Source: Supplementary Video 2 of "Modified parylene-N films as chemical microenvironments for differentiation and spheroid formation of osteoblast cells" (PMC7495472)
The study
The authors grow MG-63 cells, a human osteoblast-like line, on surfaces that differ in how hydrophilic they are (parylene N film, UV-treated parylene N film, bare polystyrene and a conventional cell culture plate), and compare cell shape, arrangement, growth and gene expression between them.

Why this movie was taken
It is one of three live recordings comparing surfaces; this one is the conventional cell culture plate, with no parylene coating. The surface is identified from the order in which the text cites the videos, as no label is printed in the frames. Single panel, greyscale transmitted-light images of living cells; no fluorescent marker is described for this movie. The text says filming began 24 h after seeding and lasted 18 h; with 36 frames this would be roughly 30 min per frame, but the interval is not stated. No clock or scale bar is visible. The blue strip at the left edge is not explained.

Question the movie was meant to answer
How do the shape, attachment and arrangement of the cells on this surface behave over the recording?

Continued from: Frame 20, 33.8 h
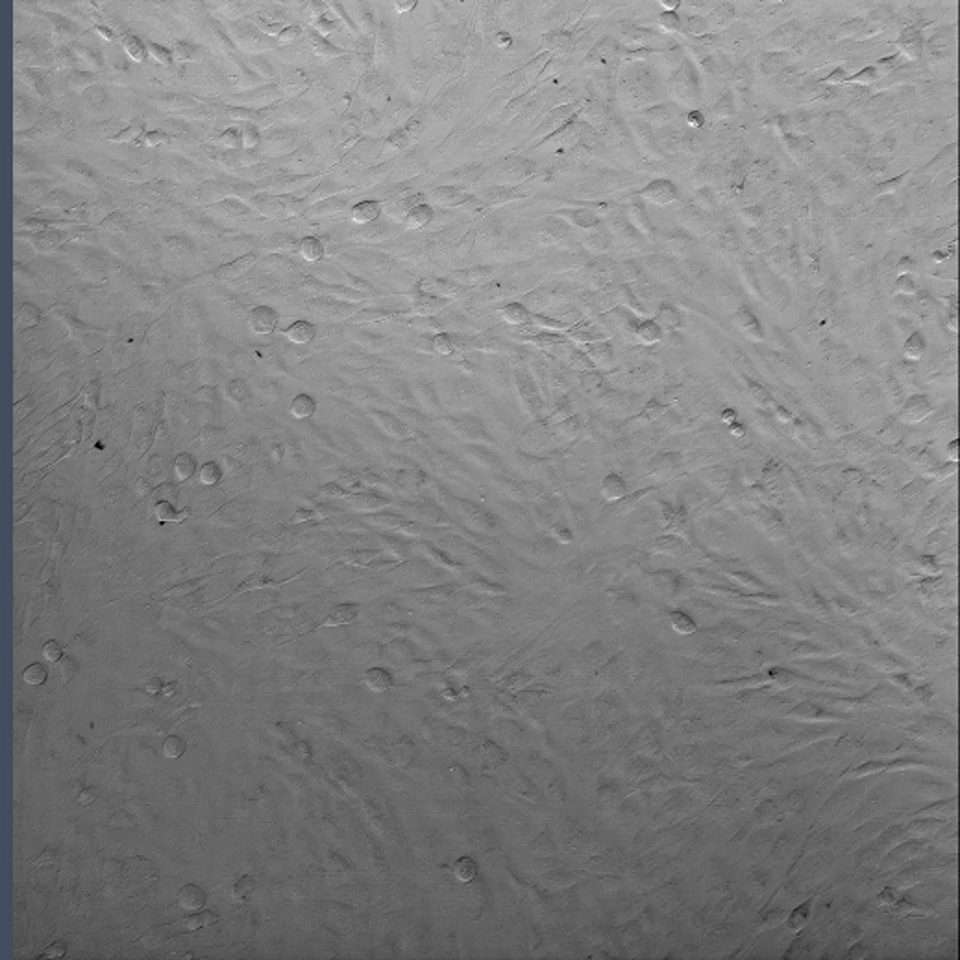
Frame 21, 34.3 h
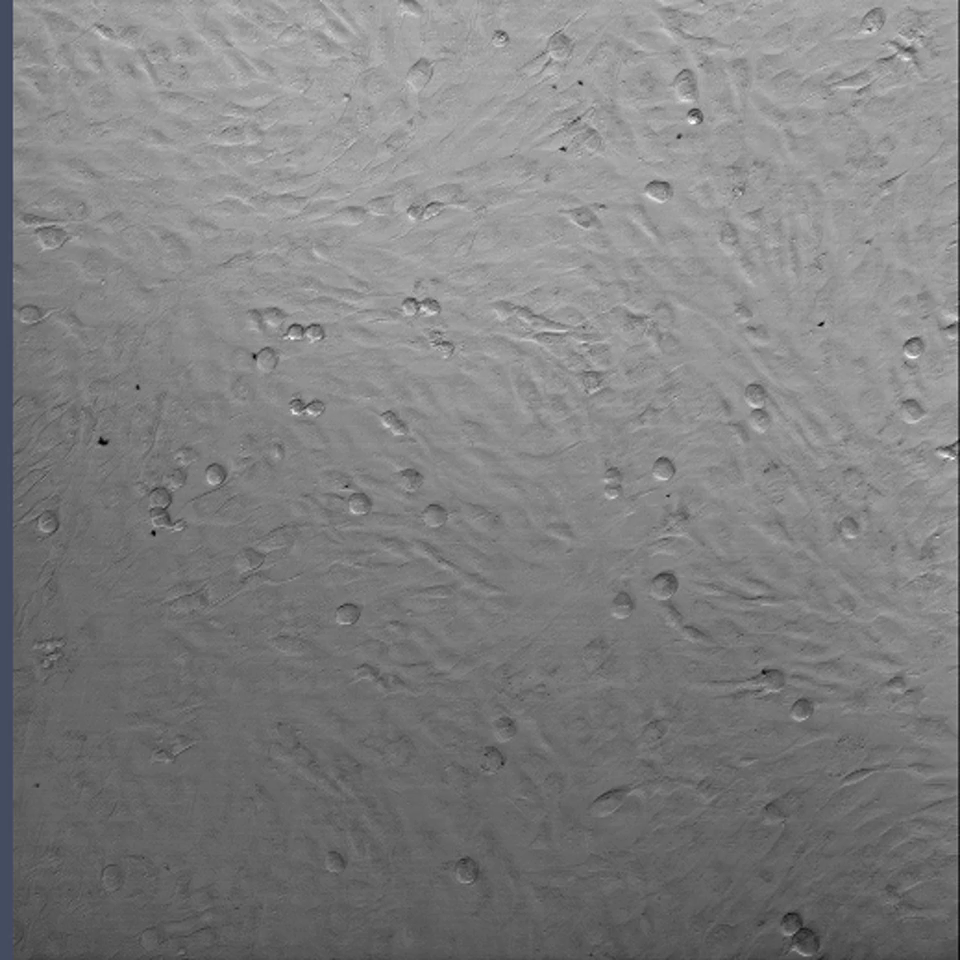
The layer has caught several cells in cytokinesis at once, the clearest cluster of divisions so far. Left of centre, two smooth spheres have each become a touching pair of nearly equal bodies, and the tapered dome right of centre has done the same; a contractile actomyosin ring is the likely cause. Another pair nearby has no recorded sphere before it, only a low granular cell, so rounding and division may fit within one frame interval.

Recovery keeps pace. Of two adjoining spheres in the upper left, one is now low, tapered bodies and the other a lumpy pair, while several lower-left spheres have become lumpy or flat.

Fresh spheres around the centre and right replace them, and two partly rounded cells near the right edge have finished rounding, so mitotic entry is still active. The persistent mid-left cell now has a round body beside its lumpy, process-bearing part: late division or a rounding neighbour. Two compact cells near the top still do not spread, and the streams hold.

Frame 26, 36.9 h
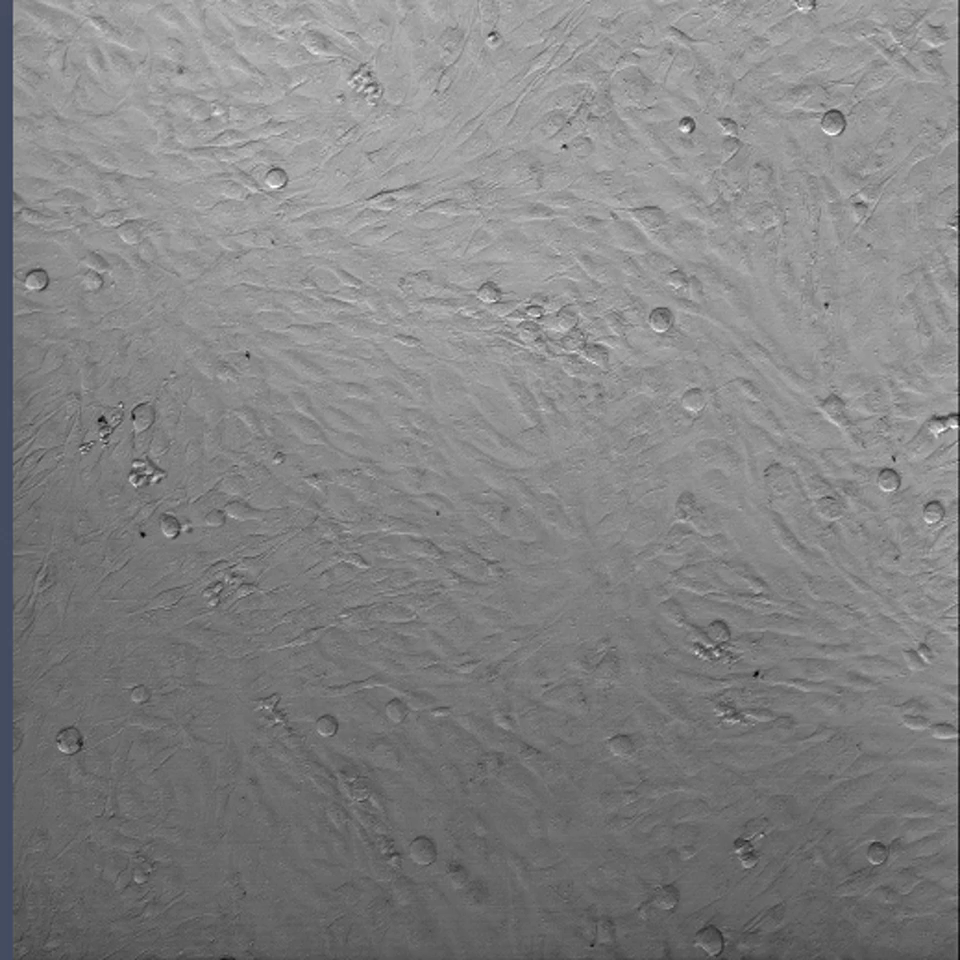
The layer is still dividing asynchronously, and nearly all the divisions caught in cytokinesis at 34.3 h have finished. The touching pairs left of centre had largely lost their raised, paired form by 34.8 h, presumably because daughters rebuild adhesions almost as soon as they separate. A cell at upper right gives the cleanest sequence so far: sphere at 35.8 h, dumbbell at 36.3 h, low remnants by 36.9 h, while a new sphere appears beside it.

Further up, a domed cell keeps its long tapered processes while it becomes a blebbing mass at 36.3 h, then almost flattens, so complete rounding seems unnecessary. Near the centre, an elongated group has become a cluster of round bodies; several neighbouring divisions are likely, but piling or blebbing death is possible.

The persistent mid-left cell is round again from 34.8 h, at times with a small bud or fragment at its edge, and it has not respread. A long mitotic arrest or slow death fits better than recovery. Dark granules nearby may be death debris. One small cell near the top stays compact, and the streams hold.

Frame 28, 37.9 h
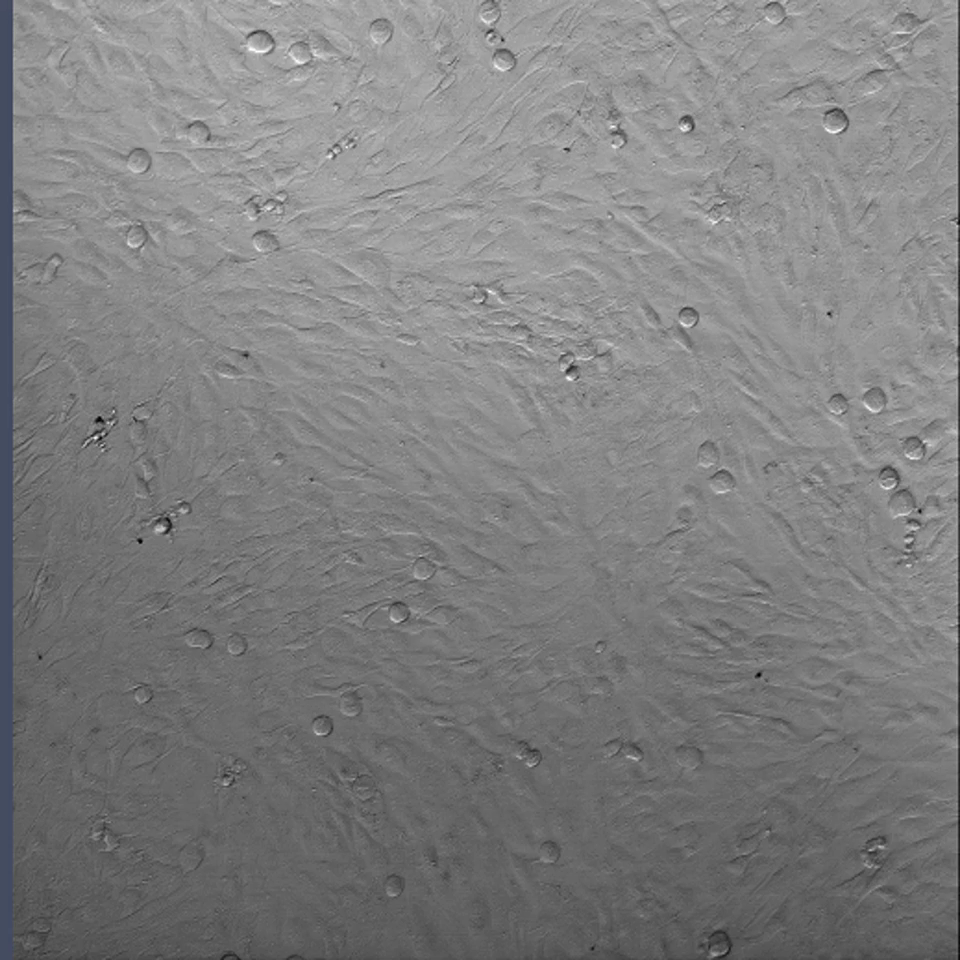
The layer enters mitosis in a burst while it completes earlier divisions. Many smooth spheres have risen by 37.9 h, especially across the upper left and along the right side, where a tapered dome finished rounding. Loosely shared cycle timing among neighbours is possible, but so is chance. One right-hand sphere now has a dark bar across it, perhaps a metaphase plate.

The sphere right of the central cluster became two slim bodies by 37.4 h, which remain aligned with the stream as a new sphere rises beside them. The daughters probably reuse their neighbours' orientation as they readhere, helping preserve the streams. In the upper left, another sphere split into a touching pair and flattened, while its neighbour rounded and then blebbed.

The central cluster has mostly flattened, favouring division over death, though two small dense bodies remain. At mid-left, the upper round cell lowered, but the lower one shrank into a dark, lumpy body, probably dying.

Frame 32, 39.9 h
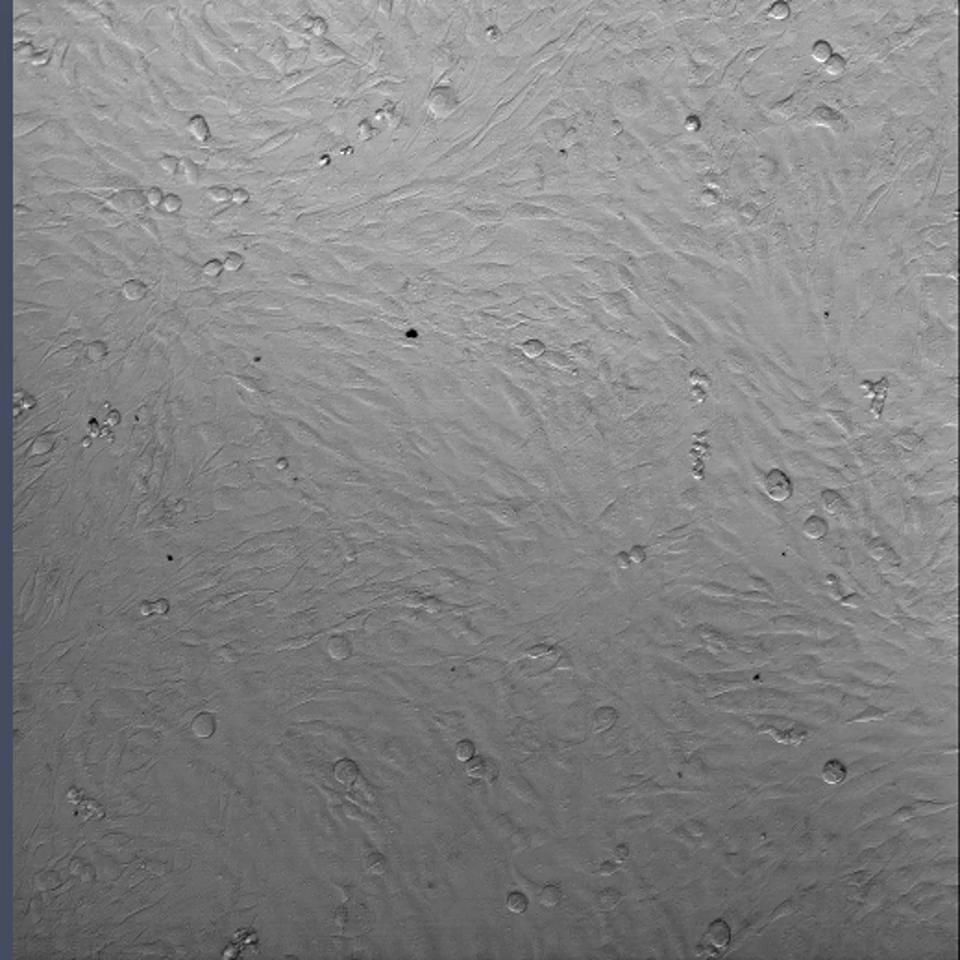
The layer turns the burst of rounding into divisions, and daughters still readhere quickly. At 39.9 h three upper-left cells have each become a touching, nearly equal pair, as has a sphere at lower left, as expected for actomyosin ring constriction. A tapered cell in the upper left goes from dome at 38.4 h to two bodies at 38.9 h and is flat by 39.4 h. The right-hand sphere with the dark bar is irregular at 38.4 h and low by 38.9 h, which supports reading the bar as a metaphase plate.

Rounding lasts longer than this collapse. An upper-right sphere that appeared at 36.9 h stays smooth to 38.9 h, blebs at 39.4 h and is low by 39.9 h. At right, another stays smooth from 37.9 to 39.4 h and blebs only at 39.9 h, alongside two others left of it. The spindle checkpoint is known to delay anaphase until chromosomes attach, which could explain such variation. At far upper right, two adjoining cells that were both lifting at 39.4 h are now round, so these look like neighbours entering mitosis together.

Below the blebbing cells at right, an unusually large cell, already granular while flat, has rounded since 38.9 h; a polyploid mitosis or a stressed, vacuolated cell are both possible. The shrunken mid-left body dwindles further, supporting death. The small compact cell near the top persists, and the streams hold.

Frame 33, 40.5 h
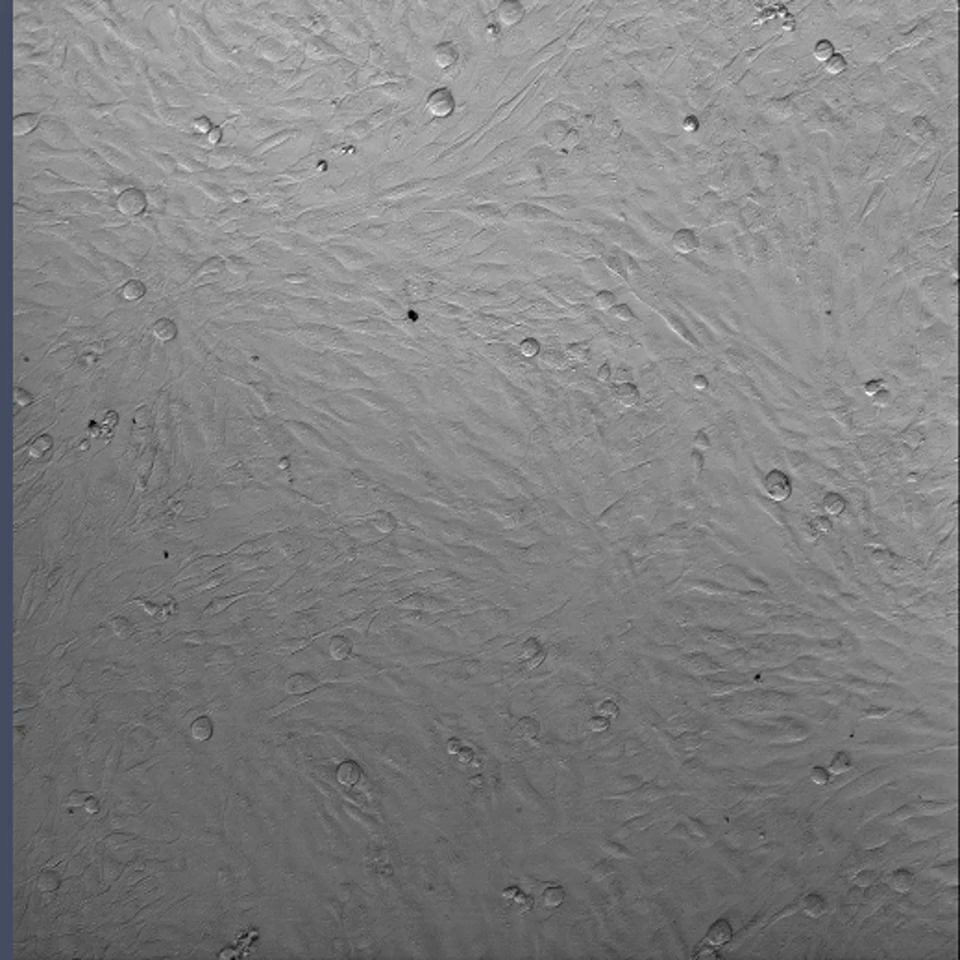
The layer settles the burst's divisions while new cells enter mitosis. The touching upper-left pairs are mostly low and tapered, and the lower-left pair is lumpy with a process, as daughters rebuild adhesions at different rates. The two adjoining cells at far upper right stay round, which fits two neighbours still in mitosis rather than daughters slow to spread.

The three blebbing cells at right also diverge. One chain has become two low bodies lying end to end, as expected for respreading daughters. Another leaves a small smooth sphere, perhaps a late daughter or a dying remnant, and the third is still compact.

Cytokinesis continues: a granular sphere at lower right and an oval cell at upper left are now pairs, and a low dome near the centre has become two bodies without a recorded sphere, again suggesting that full rounding is optional. Domes near the top and at upper left have become spheres. The large granular cell stays round and undivided, its nature unresolved. The streams hold.

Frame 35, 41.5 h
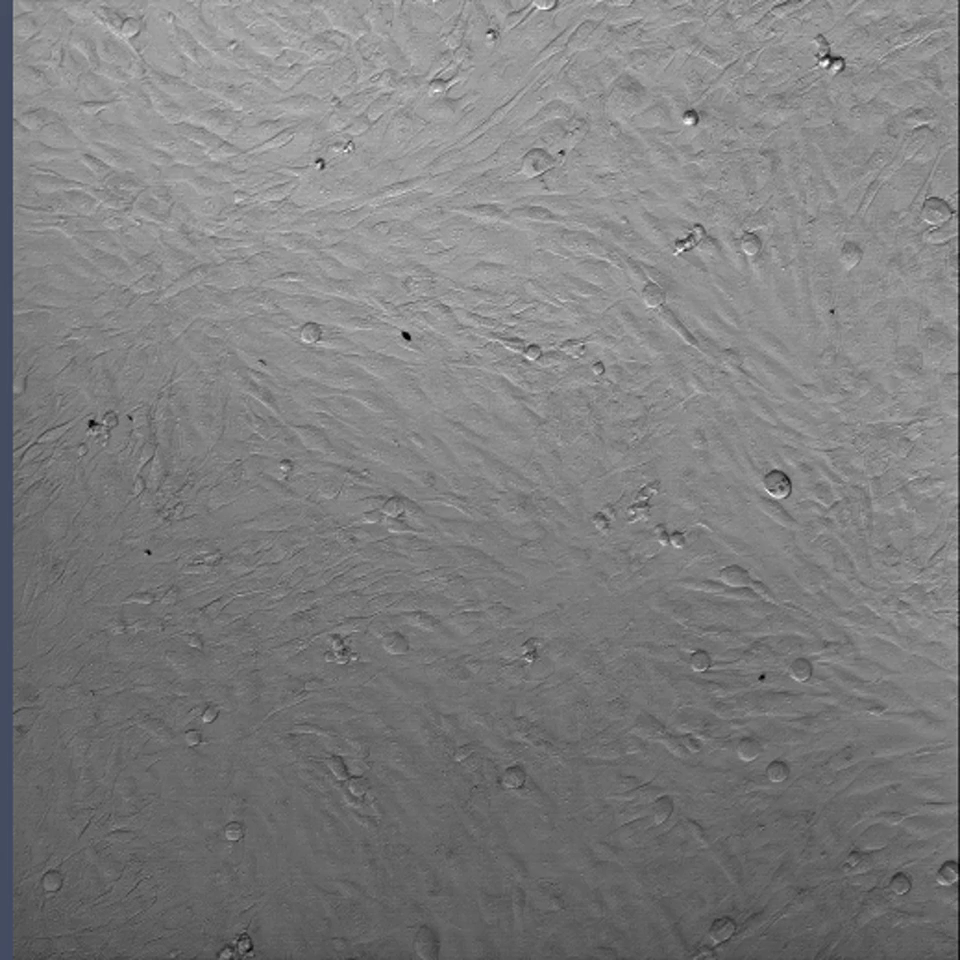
The layer finishes most of the burst's divisions and keeps replacing them with newly rounded cells. Below centre at left, one sphere becomes a blebbing chain at 41.0 h and then two slim bodies lying end to end along the stream, so the daughters readhere in line with their neighbours. A sphere to its left separates into two small round bodies more slowly. The sphere near the top and the one at upper left bleb at 41.0 h, and both have mostly flattened by 41.5 h.

The third compact cell at right has respread, supporting division, and the small smooth sphere is gone, either spread or detached. At far upper right, the lower of the two adjoining cells breaks into blebs at 41.0 h while the upper stays smooth; by 41.5 h both have given way to a tight chain of small bodies. Two divisions in quick succession are the simplest reading, though blebbing death is possible.

At upper right, one sphere blebs as new ones rise nearby, including a dome that keeps a long process along its stream. The large granular cell has now been round for about 2 h without dividing. That is no longer than the upper-right sphere that stayed smooth from 36.9 to 38.9 h before blebbing, so slow mitosis remains possible. The streams hold.

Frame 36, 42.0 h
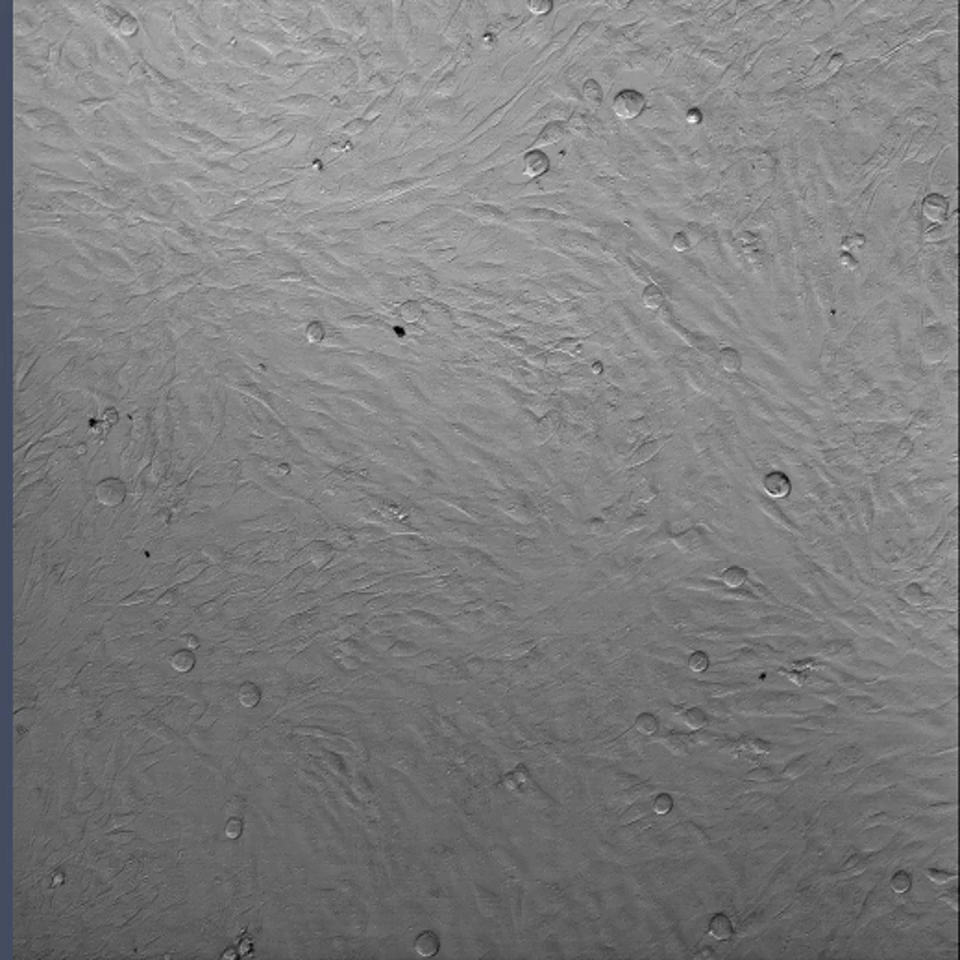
The layer still divides asynchronously 18 h into filming, with cells lifting as others readhere. The lumpy chain at far upper right has collapsed into low, elongated bodies lying along the stream. This favours completed divisions and respreading over death, though some material could have detached.

At upper right, neighbouring cells show successive steps. An oval cell has become two bodies, probably by cytokinesis, a sphere has become a low blebbing mass, and the earlier blebbing chain has left a small round cell beside a faint low one, as if one daughter readheres first. The lumpy bodies near the centre have also flattened.

The upper-middle dome has become a sphere that keeps a short tether, and an unusually large flat cell near it has rounded within one frame. The cell with the long process stays round along its stream. The large granular cell remains undivided after about 2.6 h, only a little longer than other rounded cells here; slow mitosis, arrest and stress all remain open. The streams hold, so on this plate adhesion is released briefly and locally without visibly disturbing alignment.

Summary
MG-63 cells hold the plate through adhesions and flatten against it. To divide, they loosen that grip, round up, split and spread again, presumably through focal-adhesion disassembly, cortical actomyosin contraction and renewed integrin attachment. At 24.0 h the cells already formed a nearly continuous layer of flat, mostly spindle-shaped cells in local streams. From 24.5 h, single cells rounded, blebbed or became pairs, then flattened. Most collapsed within one or two frames (roughly 30–60 min), while the rounded stage varied more, reaching at least 2 h in one upper-right cell (36.9–38.9 h).

Raised cells and lumps rose from about 15 at 24.0 h to about 40 by 33.3 h and stayed near that level to 42.0 h. Groups reached cytokinesis together at 34.3 h and 39.9 h, and division was still under way at the end. The flat cells between them also gained relief, most clearly from about 29 to 37 h, which probably reflects tighter packing. A few cells fragmented without respreading, probably dying, such as the right-edge cell from 30.2 h. Of four small compact cells near the top, one spread at about 26–27 h, one crumbled at about 32.7 h and two stayed compact to the end. The streams kept their directions, changing by a median of about 7° over 18 h, so cells were replaced locally within a stable arrangement.

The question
The movie answers this partly. On this surface, taken to be the culture plate from citation order, cells are flat, elongated and locally aligned, with different stream directions across the field (24.0, 33.8 and 42.0 h). Attachment is stable for most cells and is lost briefly around division: the upper-right cell goes from sphere to dumbbell to low remnants between 35.8 and 36.9 h. Cells do not gather into lasting aggregates, and blebbing clusters mostly flatten, as at 42.0 h. By contrast, in the study's Supplementary Video 1 a cell sheet pulls itself into compact spheroids over about 18 h, so holding a flat layer is not simply what these cells always do. First attachment and spreading happened before filming. Adhesions are not labelled, low margins are hard to trace, and one field per surface cannot show that wettability causes the difference.

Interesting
1. Some daughters readhere end to end along their stream (37.4 and 41.5 h). Retraction tethers or neighbours may orient division and so preserve the streams; in other cultured cells, daughters respread along retraction fibres into the mother's footprint (PMC7614879). I am moderately sure of the examples, but not that they are typical. Labelling chromosomes and membranes, then comparing division angles in aligned and sparse cultures, would test it.

2. Raised cells nearly triple by 33.3 h and then hold steady, and neighbours sometimes enter or leave mitosis together (33.3 and 39.9 h). This could reflect partial cycle synchrony, recovery from handling or growth. The rise is fairly clear, but its cause is not. A FUCCI cycle reporter with lineage tracking, in replicate fields with varied handling before filming, would separate these.

3. One mid-left cell stayed raised far longer than its neighbours. It rounded by 29.1 h, bent and bulged at 33.8–34.3 h, was round again to 37.4 h, then shrank into dark lumps and faded by 39.4 h. Mitotic arrest ending in death would fit, as prolonged arrest is known to end in either death or slippage (PMC3006339), but interphase detachment or stress could too. A large granular cell, still undivided from 39.4 to 42.0 h, is less unusual. I have low confidence in any one cause. Histone and caspase reporters, with and without checkpoint (Mps1) inhibition, would tell.

